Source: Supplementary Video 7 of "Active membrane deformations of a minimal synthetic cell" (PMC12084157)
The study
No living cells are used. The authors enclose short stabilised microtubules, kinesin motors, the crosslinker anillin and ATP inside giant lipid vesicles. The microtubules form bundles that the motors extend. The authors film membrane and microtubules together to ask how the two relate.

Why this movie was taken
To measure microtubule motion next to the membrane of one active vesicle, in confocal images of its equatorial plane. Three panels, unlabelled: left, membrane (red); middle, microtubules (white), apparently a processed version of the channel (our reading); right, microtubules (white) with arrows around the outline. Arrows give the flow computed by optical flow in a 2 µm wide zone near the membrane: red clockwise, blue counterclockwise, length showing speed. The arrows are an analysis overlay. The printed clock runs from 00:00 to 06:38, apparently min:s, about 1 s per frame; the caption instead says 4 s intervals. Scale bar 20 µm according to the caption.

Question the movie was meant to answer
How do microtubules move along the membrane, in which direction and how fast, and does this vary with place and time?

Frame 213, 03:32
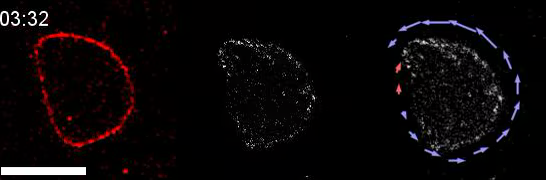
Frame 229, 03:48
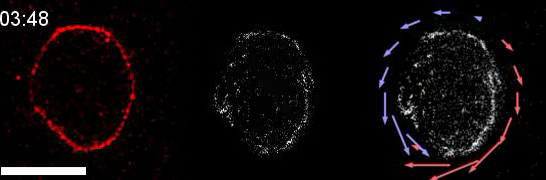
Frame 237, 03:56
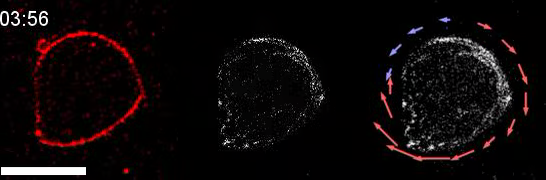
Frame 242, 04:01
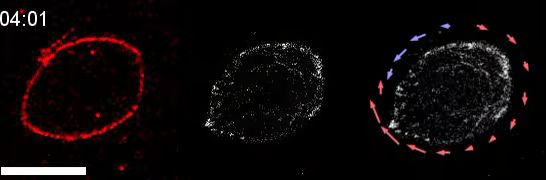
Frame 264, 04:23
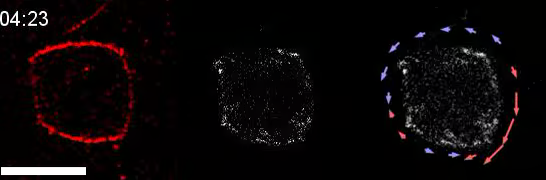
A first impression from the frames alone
Converging membrane-adjacent flow precedes corner formation, so transport may write the shape. Seen: two microtubule clusters travel toward each other along the membrane, and the lower left corner sharpens where they collect (03:48-03:56). Similar sequences occur at the bottom before 05:52 and before 06:31. The summary's whole-movie analysis put convergence about 5-8 s ahead of a corner, with a weak correlation above chance. Inference: opposing streams may deliver and jam filaments into a brace that then pushes the membrane out, so tangential flow would predict later curvature. The alternative is that a common cause, or the moving outline itself, creates part of the lag.

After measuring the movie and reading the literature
Travelling vesicle corners met once and merged
In one synthetic vesicle, the corner that seemed to be built by two colliding microtubule streams came from corners that already existed and travelled with the streams until they joined, a kind of event the source paper already describes; how often streams build corners this way could not be shown.

Short microtubules, kinesin and anillin form bundles that lengthen inside a vesicle. The first reader saw two clusters run toward each other along the membrane, a corner appear where they met, and suggested that opposing streams jam into a brace that pushes the corner out.

First, the limits. One vesicle could be measured. No movie perturbs flow or shape, so cause is untested. My own wider claim, that convergence usually means corners about to merge, failed: two ridges became one in 7 of 23 strong convergence events, against 5.6 expected by chance, and the split of corner onsets by nearby corners depended on the curvature threshold.

What is seen in the flagged event is clearer. The opposing streams are real; arrows and an independent flow measurement agree (r=0.71). But the corner is not made from smooth membrane. One corner, tracked for about 100 s, slides down the left flank, another sits at the bottom, and they join at frames 231-233. Video 3, the same event at six times finer sampling, shows the same ridges joining. Soon afterwards the flow at that corner is one-way.

Across the movie, convergence leads curvature by about 8 s, or 5 s in Video 3, above shifted nulls and unchanged by drift removal. It coincides with the rate of curvature change to within 2 s, so there is no evidence of a separate causal delay. Corners move with local microtubules (r=0.71, slope 0.83, 688 corner-frames), and transport describes curvature change better than convergence alone.

Several measurements go against simple transport. Fitted coefficients are below one. Corner motion correlates better with later than with earlier flow, and density does not lead curvature. Convergence adds prediction of curvature at 8 s beyond the transport terms, curvature also predicts later convergence, and 18 of 23 strong arrow convergence events are followed by a corner, against 11.7 expected (13 of 19, p=0.053, by my flow). Local compression or two-way coupling therefore remains possible.

I conclude that this event was a merger of travelling corners (about 0.85), and that transport is the likelier, not proven, source of the overall lag (about 0.6). The source paper already states that clusters transport the deformations they induce and that these merge or split; Fig. 4c shows merging and Fig. 4d appears by eye to plot this collision. Supp. Fig. 8 shows the same flow method. The lag adds detail, not a new phenomenon. Simulated active-particle vesicles show a related density-curvature feedback.

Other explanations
(a) Convergence compresses or jams filaments and sharpens or creates a corner (first reader). For: 18 of 23 strong arrow convergence events are followed by a corner; added prediction at 5-8 s; at threshold 1.8 onsets without a tracked neighbour are also preceded by convergence (+0.5 to +0.9 SD); the frame-381 onset has convergence +1.7 SD and no tracked neighbour. Against: in the flagged event corners pre-exist; convergence barely precedes microtubule density (r=0.09, at the 95% null); no delay against growth rate. About 0.25 as the main cause of the whole-movie relation; low for the flagged event.
(b) Shape steers flow, or mutual coupling. For: curvature predicts later convergence above null (+0.019 to +0.024 at 5 s); flow-after-corner asymmetry. Against: the raw lag has convergence first. About 0.1 as main cause.
(c) Moving-outline artefact. For: a sliding corner carries its microtubules, so flow and corner motion are not independent. Against: normal motion and drift removed without effect. About 0.05.

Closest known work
Nearest: PMC12084157 (source, opened): same vesicle, deformations carried by microtubules, colliding flows, merging. Left as new: only the lag numbers and the corner-flow speed comparison. PMC5039690 (opened, passages): simulated 2D vesicles with active particles; density-curvature feedback gives pinched high-curvature spots. Same: clusters and corners coincide. Differs: particles not bundles; colliding corners not treated in the passages read. Search openings only: PMC5117871 (converging cortical flow forms a furrow in C. elegans; contractile cortex), PMC5121334 (active nematic shells), PMC13400641 (self-propelled actin and protrusion).

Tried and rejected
Merger as the general rule: tested, not above chance. Automatic closing track pairs: 5 of 46 track ends at threshold 1.2, 0 of 34 at 1.5, 0 of 25 at 1.8; this detector also missed the flagged merger at 1.5, where the traced ridges end 80 deg apart, so it is insensitive. Onset split: threshold-dependent, withdrawn. Arrow artefact: rejected by independent flow (r=0.71; main versus Video 3 r=0.80). Drift: no effect. Genuine 5-8 s delay: not supported against growth rate. First reader's other sequences: before frame 353 moderate curvature already lies beside the site; before 392 growth looks gradual and local. A script failed on syntax and was rerun.

